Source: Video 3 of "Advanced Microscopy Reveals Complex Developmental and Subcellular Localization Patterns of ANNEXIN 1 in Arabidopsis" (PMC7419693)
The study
The authors make Arabidopsis thaliana plants carrying ANN1 fused to GFP under its own promoter (proANN1::ANN1:GFP, Col-0 background) and use several kinds of microscope to map where the protein is found in living seedlings, from organs down to parts of cells.

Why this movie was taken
It is part of the basic description of growing roots. Three views aligned along the root's long axis were filmed by light-sheet microscopy; this is the third, the one furthest from the root tip. The seedling was about 3 days old and untreated, with its root growing in medium in the microscope chamber. Green is ANN1-GFP, the only marker. Single panel; each frame is a maximum intensity projection of a z-stack. Stacks were taken every 5 min; the printed clock runs from 0.0 to 3.6 h. Scale bar 50 µm. The match to Video 3 rests on file name and content; the paper gives 7–15 h for the full recordings, longer than this clip.

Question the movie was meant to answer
How is ANN1-GFP distributed among and within the cells of this part of the root, and does this change as the root grows?

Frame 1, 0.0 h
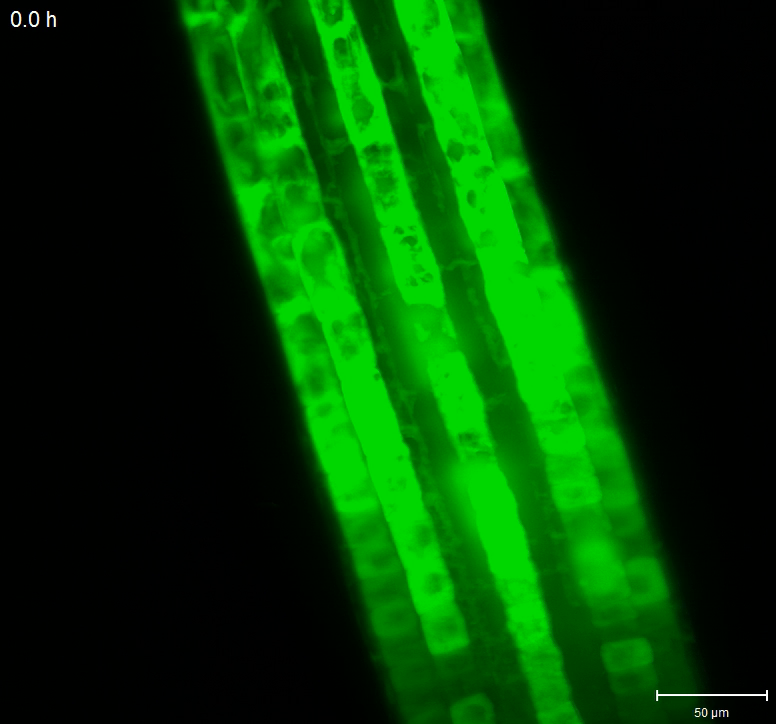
This is the epidermis of a growing Arabidopsis root, in which cells leave the meristem, elongate as their vacuoles swell, and differentiate in lengthwise files. Hair-forming files (trichoblasts) alternate with non-hair files (atrichoblasts), a fate set by position over the underlying cortex. ANN1 is a soluble protein that binds membrane phospholipids in a calcium-dependent way and has been linked to calcium transport, secretion and growth. Because the fusion runs from its own promoter, ANN1-GFP reports both which cells make the protein and where it sits. The movie asks whether that pattern shifts as cells mature.

At the start, the files already differ sharply. ANN1-GFP fills cells in some files, while their neighbours hold only a thin, net-like signal that probably marks cytoplasmic strands and the thin layer around a large vacuole. The rich files are probably trichoblasts, although no hair bulges are visible to confirm it. The scattered dark gaps in their longer cells are probably vacuoles excluding a largely cytoplasmic protein; the single round gap in the middle of several short cells could instead be a nucleus. Saturation and projection through depth hide any membrane enrichment. Cells are shorter and several are dimmer at the lower end, presumably the younger, tipward side, suggesting that ANN1 builds up as elongation begins. Levels also vary between cells within a file, so cell identity alone does not set abundance.

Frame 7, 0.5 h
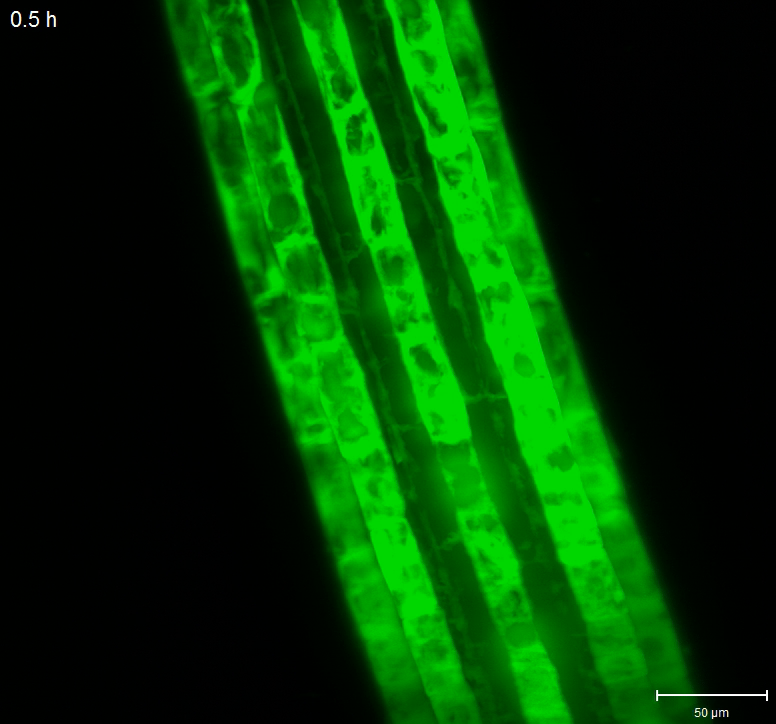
The root is growing by elongation within this zone, with each cell stretching along the root axis and pushing its younger neighbours tipward. In the central ANN1-rich file, the end wall above the dim cell advances about 65 µm, while the top of the bright cell farther tipward advances about 85 µm. The stretch between them lengthens by roughly a third, at a fairly steady pace. This confirms the lower end as tipward, so a fixed place in the view now samples older cells.

ANN1-GFP stays in the same files, but within them its solid fill opens into a mesh around larger dark gaps. Vacuoles probably enlarge and merge as water uptake drives elongation, squeezing ANN1-bearing cytoplasm into strands and a thinner outer layer. Dilution, bleaching or a shift in focus could also thin the signal, so falling ANN1 production is not shown. In the ANN1-poor files, fine strands keep rearranging, probably through cytoplasmic streaming. No hair bulges are visible.

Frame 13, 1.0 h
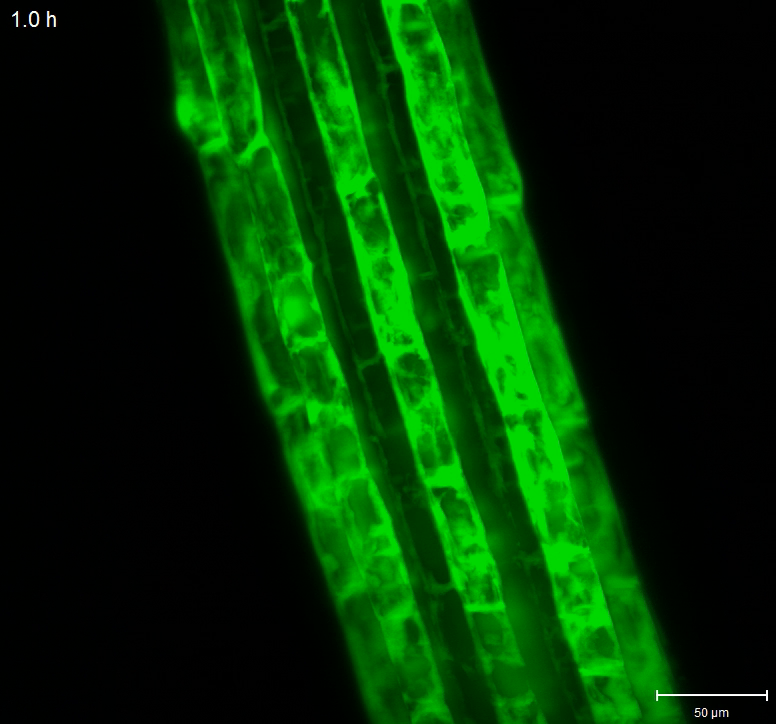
The root is now starting hairs while still elongating. Outer-edge cells on both flanks swell outward just above their tipward end walls, where Arabidopsis hairs normally emerge. The clearer swelling appears by about 0.8 h and is rich in ANN1-GFP by 1.0 h, while the opposite one is dimmer. In other work, hair initiation follows local ROP GTPase activity and wall loosening. ANN1 may join that secretory site, but extra cytoplasm there would look the same. These flank files are less bright than their neighbours, and adjacent files rarely both form hairs, so the trichoblast identity of the brightest files remains unproven.

Elongation stays steady: an end wall near the clearer bulge advances about 26 µm, against about 75 µm for the central-file wall above the dim cell. ANN1-GFP in that central file retreats further to cell margins, end walls and strands, consistent with vacuoles enlarging. The dim cell stays dim, so ageing alone has not yet raised its ANN1.

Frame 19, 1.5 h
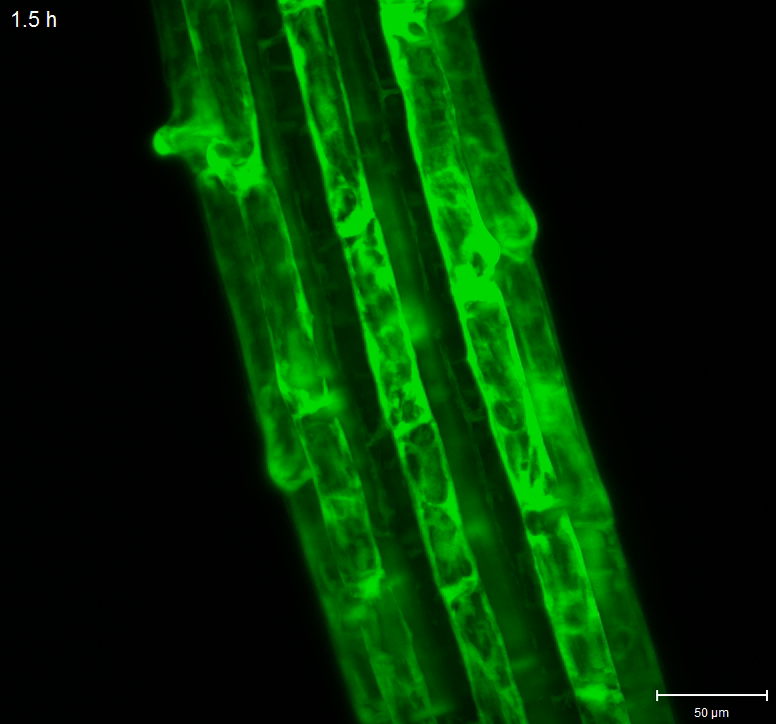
The root is now making hairs in several files. The brighter flank bulge stays low until about 1.3 h, then narrows into a short, ANN1-rich tube, probably the switch from swelling to tip growth. The opposite bulge remains a broad dome, and a new one appears by about 1.3 h on the younger part of the first flank. ANN1-GFP follows the tube into its apex and outlines the domes, which fits cytoplasm or membrane at a secretory site; this view cannot separate them.

The brightest file also appears to swell beside its tipward end wall by 1.5 h, and the file next to the first tube shows a rounded, ANN1-outlined bulge at the same place in its cell. This supports trichoblast identity and weakens my adjacency objection, since projection could hide a dim file between each of them and the flank.

In the central file, one cell lengthens by about 18%, its younger neighbour by about 30%, so elongation probably slows with age. Their ANN1 mesh keeps opening around enlarging dark spaces, probably vacuoles. The dim cell has been carried out of view, leaving its later ANN1 level unknown.

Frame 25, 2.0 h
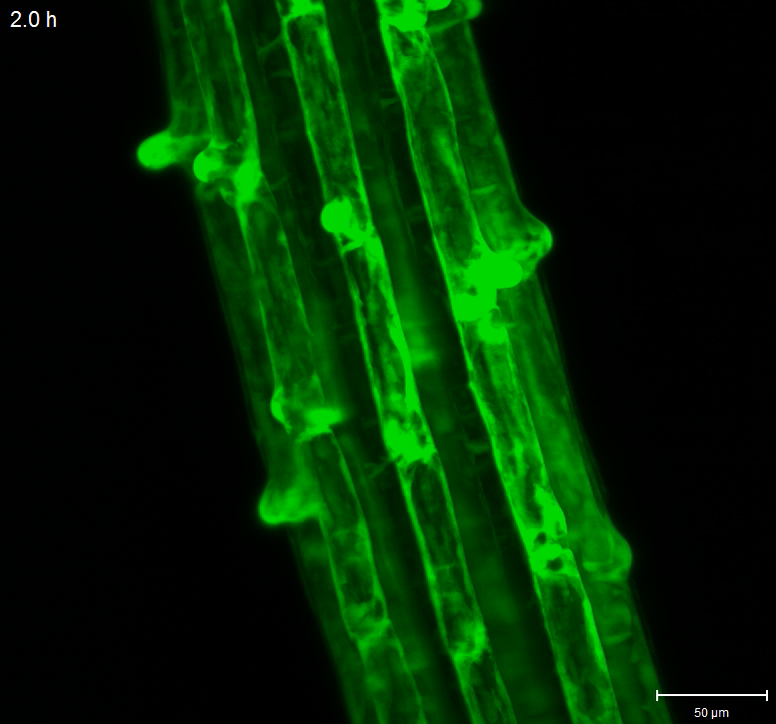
The epidermis has moved further from elongation into hair formation, and the central ANN1-rich file has now joined in. The cell just shootward of the two measured earlier pushes out a round bulge above its tipward end wall by 1.6–1.7 h. A younger cell in the file beside the tube-bearing flank and one on the younger part of the opposite flank also bulge. With bulges in all three bright files and none visible in the dark files between them, the bright files are very probably trichoblasts, settling my doubt at 1.0 h.

ANN1-GFP does not simply build up in a bulge. The central bulge is filled at 1.7 h, a hollow rim at about 1.8 h and filled again at 2.0 h, and the first tube briefly hollows at 1.8 h too. Cytoplasm and vacuole probably trade places, although shifting focal depth could contribute. The first tube extends outward by only about 8 µm, so fast tip growth has probably not begun.

In the central file, the two cells measured before lengthen by only about 10% and 19%, consistent with elongation slowing as hairs start.

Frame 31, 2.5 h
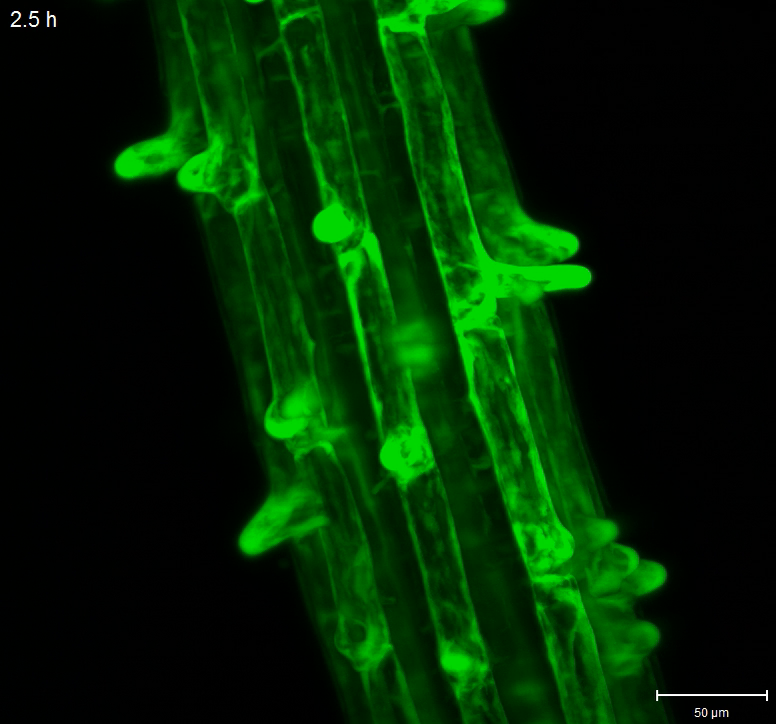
The brightest trichoblast has switched from swelling to tip growth. Its broad bulge narrows into a tube about 10 µm wide that advances roughly 30 µm, or about 1 µm per minute, close to the average reported for wild-type hairs [PMC3792037]. Underneath, secretion is probably now confined to the apex, guided by ROP signalling, calcium and actin. ANN1-GFP fills this hair to its tip while the dense pool at its base opens into strands, suggesting that cytoplasm moves into the hair. Saturation still prevents a test of membrane enrichment.

The first tube adds only about 12 µm and now shows a dark core behind a bright apex, probably vacuole or thinner cytoplasm. The older dome on the flank beside the leading hair narrows into a tube and also adds about 12 µm. Initiation order therefore does not predict speed here, though projection shortens hairs that point toward or away from the viewer.

In the central file, the next younger cell raises a bulge by 2.3 h, which briefly opens a dark centre at 2.4 h, as its older neighbour's did. More domes appear on the younger part of the flank beside the growing hair. That younger cell lengthens by only about 4%, so hair growth is overtaking axial elongation.

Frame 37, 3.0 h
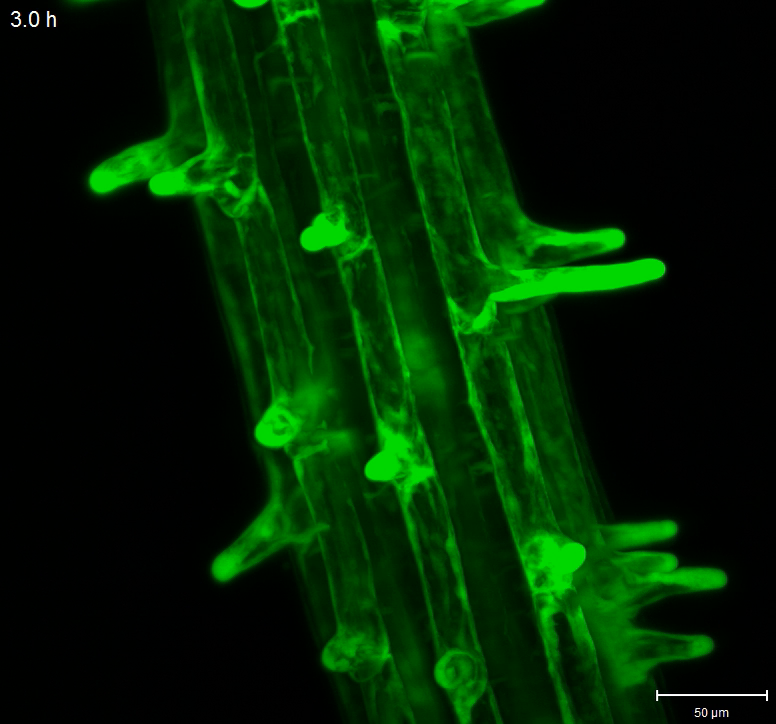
The epidermis has moved from bulging to widespread tip growth, while axial elongation has nearly stopped: bulges along the files move only a few micrometres apart. The leading hair advances steadily by about 34 µm, still near 1 µm per minute. Domes on the younger part of its flank narrow into tubes and add roughly 25 µm. The older hair beside it speeds up to about 21 µm, so its earlier lag was probably a delayed switch to tip growth, but it is already slowing by 3.0 h. The first tube, on the opposite flank, gains only about 13 µm at a nearly constant pace, so a late switch does not explain its slowness; it may point partly along the line of view. The central bulges are only beginning to taper.

In the leading trichoblast, ANN1-GFP thins at the hair base and in the cell body but keeps filling the hair. Dark streaks enter its shank, then mostly disappear by 3.0 h, probably as vacuole and streaming cytoplasm shift. Several other hairs keep bright tips over thinner shanks, consistent with cytoplasm collecting where secretion occurs. In other work, *ann1* mutants lack a calcium conductance of the root-hair apex and grow shorter hairs [PMC4844307]. ANN1 may therefore act at these tips, but its distribution alone cannot show that.

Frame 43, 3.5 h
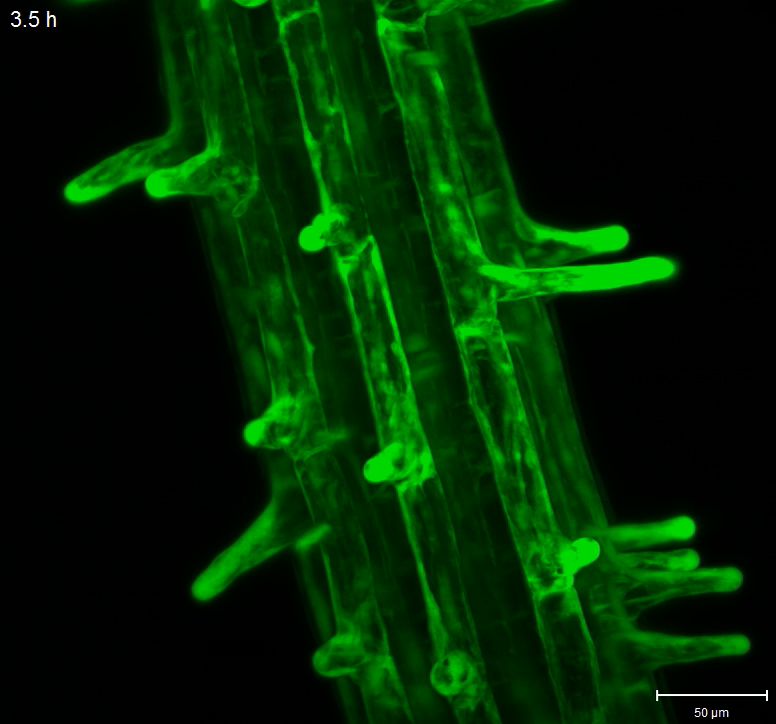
Tip growth is no longer uniform across the epidermis. Hairs on the leading hair's flank slow one after another between about 3.0 and 3.3 h: the leading hair gains only about 5 µm, almost all before 3.2 h, against 34 µm in the preceding half hour, its older neighbour about 2 µm, and the younger hairs 7–16 µm. On the opposite flank the first tube and a younger hair keep extending at their earlier pace, about 12 and 13 µm. Wild-type hairs in other work grow for hours [PMC3792037], so ageing alone is unlikely to slow hairs of such different lengths together. The leading tip's edge blurs about twofold as it stops, so this hair is probably turning out of focal depth and its arrest is not proven. Its neighbours' tips stay sharp, leaving local stress or a slight root rotation as possible causes there.

In the leading trichoblast, a thick ANN1-rich strand runs along the cell body into the hair by 3.1–3.2 h, then disperses. Dense signal gathers briefly beside the end wall, and by 3.5 h dark spaces open the hair's basal half while its distal half stays filled. Streaming cytoplasm and vacuole entering the shank probably cause this. ANN1-rich tips persist in slowed and growing hairs alike, so apical signal alone does not report growth rate. Bulge spacing along the files is nearly unchanged, confirming that axial elongation has ended here.

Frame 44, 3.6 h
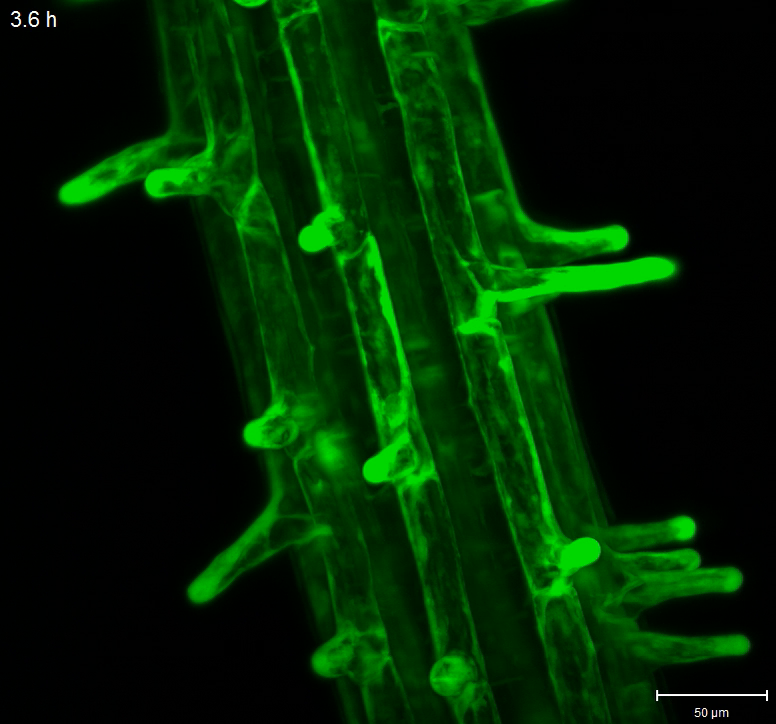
Within one imaging step, the trichoblasts rearrange their interiors far more than they grow. In the leading cell, ANN1-GFP thins across the body and gathers into a thick band running from the tipward end wall along one side of the hair base. Its younger neighbour and a central-file cell likewise collect signal along one side wall. Cytoplasmic streaming around large vacuoles probably redistributes the protein; new synthesis is unlikely to shift it so fast. A rounded, moderately bright body near the central hair base could be a nucleus, but no nuclear marker tests this.

The leading hair and its flank neighbours stay essentially still, while the two opposite-flank hairs advance about 2–3 µm. Because the files hold their positions, root rotation is now a weaker explanation for the difference, though hairs turning in depth remain possible. ANN1-rich tips persist throughout. File identity therefore sets a lasting ANN1 pattern here, while its distribution within each cell changes in minutes.

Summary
Arabidopsis root epidermal cells stretch as their vacuoles swell; cells in hair-forming files (trichoblasts) then redirect growth into hairs. From 0.0 to about 1.5 h, the cells elongate rapidly and push younger neighbours tipward. ANN1-GFP first fills the bright files, then retreats into cell margins and strands around dark spaces, probably enlarging vacuoles. From about 0.8 h, bulges form beside tipward end walls, spreading to all the bright files by 2.0 h. This makes those files very probably trichoblasts and the dark files between them atrichoblasts.

Axial elongation fades as bulges become tubes and is nearly over by 3.0 h. The leading hair grows at about 1 µm per minute from roughly 2.0 to 3.0 h, then almost stops in projection, and the other hairs on its flank slow by about 3.3 h. On the opposite flank, the first tube and a younger hair continue at about 0.4–0.5 µm per minute. ANN1-GFP collects in bulges and hair tips while thinning in cell bodies. Within minutes it also shifts along strands and side walls, probably carried by cytoplasmic streaming.

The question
The movie answers this partly. It is clear on distribution among cells: trichoblast files are ANN1-rich from 0.0 h, before hairs appear, and remain richer than atrichoblasts to 3.6 h, by roughly two- to threefold in display brightness, which saturation understates. It is also clear that the pattern within cells changes with development: nearly filled at 0.0 h, a mesh at 1.0 h, bulges and margins at 2.0 h, and hairs, especially tips, at 3.0–3.6 h.

It cannot separate plasma membrane from thin cytoplasm, because of projection and saturation. Without a cytosolic control, it cannot show that ANN1 is specifically recruited to tips. Whether total ANN1 falls is also open.

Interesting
1. ANN1 enrichment precedes hair emergence (0.0 h against about 0.8 h). ANN1 may lie downstream of hair-cell fate, although trichoblasts already have denser cytoplasm before hairs form [PMC4688357], which could contribute. I am confident of the timing, less of the cause. Test: compare proANN1-driven nuclear and free GFP in wild type and in *wer*, *cpc* and *rhd6* mutants.

2. Five hairs of different lengths on one flank slow in turn between about 3.0 and 3.3 h while their tips stay ANN1-rich; two opposite-flank hairs gain about 14–15 µm from 3.0 to 3.6 h. ANN1 may stay at the tip independently of growth. The leading tip blurs as it stops, so it has probably turned in depth; its neighbours stay sharp and may have been stressed locally, for instance by light. I am confident of the slowing in projection, not of true arrest. Test: measure hairs in 3D at lower light dose, with a calcium sensor.

3. The central bulge goes from filled to hollow to filled between 1.7 and 2.0 h, and the next younger bulge twice opens a dark centre and refills between 2.4 and 2.8 h. Vacuole and cytoplasm may compete for space before tip growth; the small round centres of the second could also be a nucleus, which in other work reaches the hair site after the bulge forms [PMC13596882]. Focus could contribute, so confidence is moderate that it recurs and low on cause. Test: add tonoplast, nuclear and free cytosolic markers, image faster and disrupt actin.

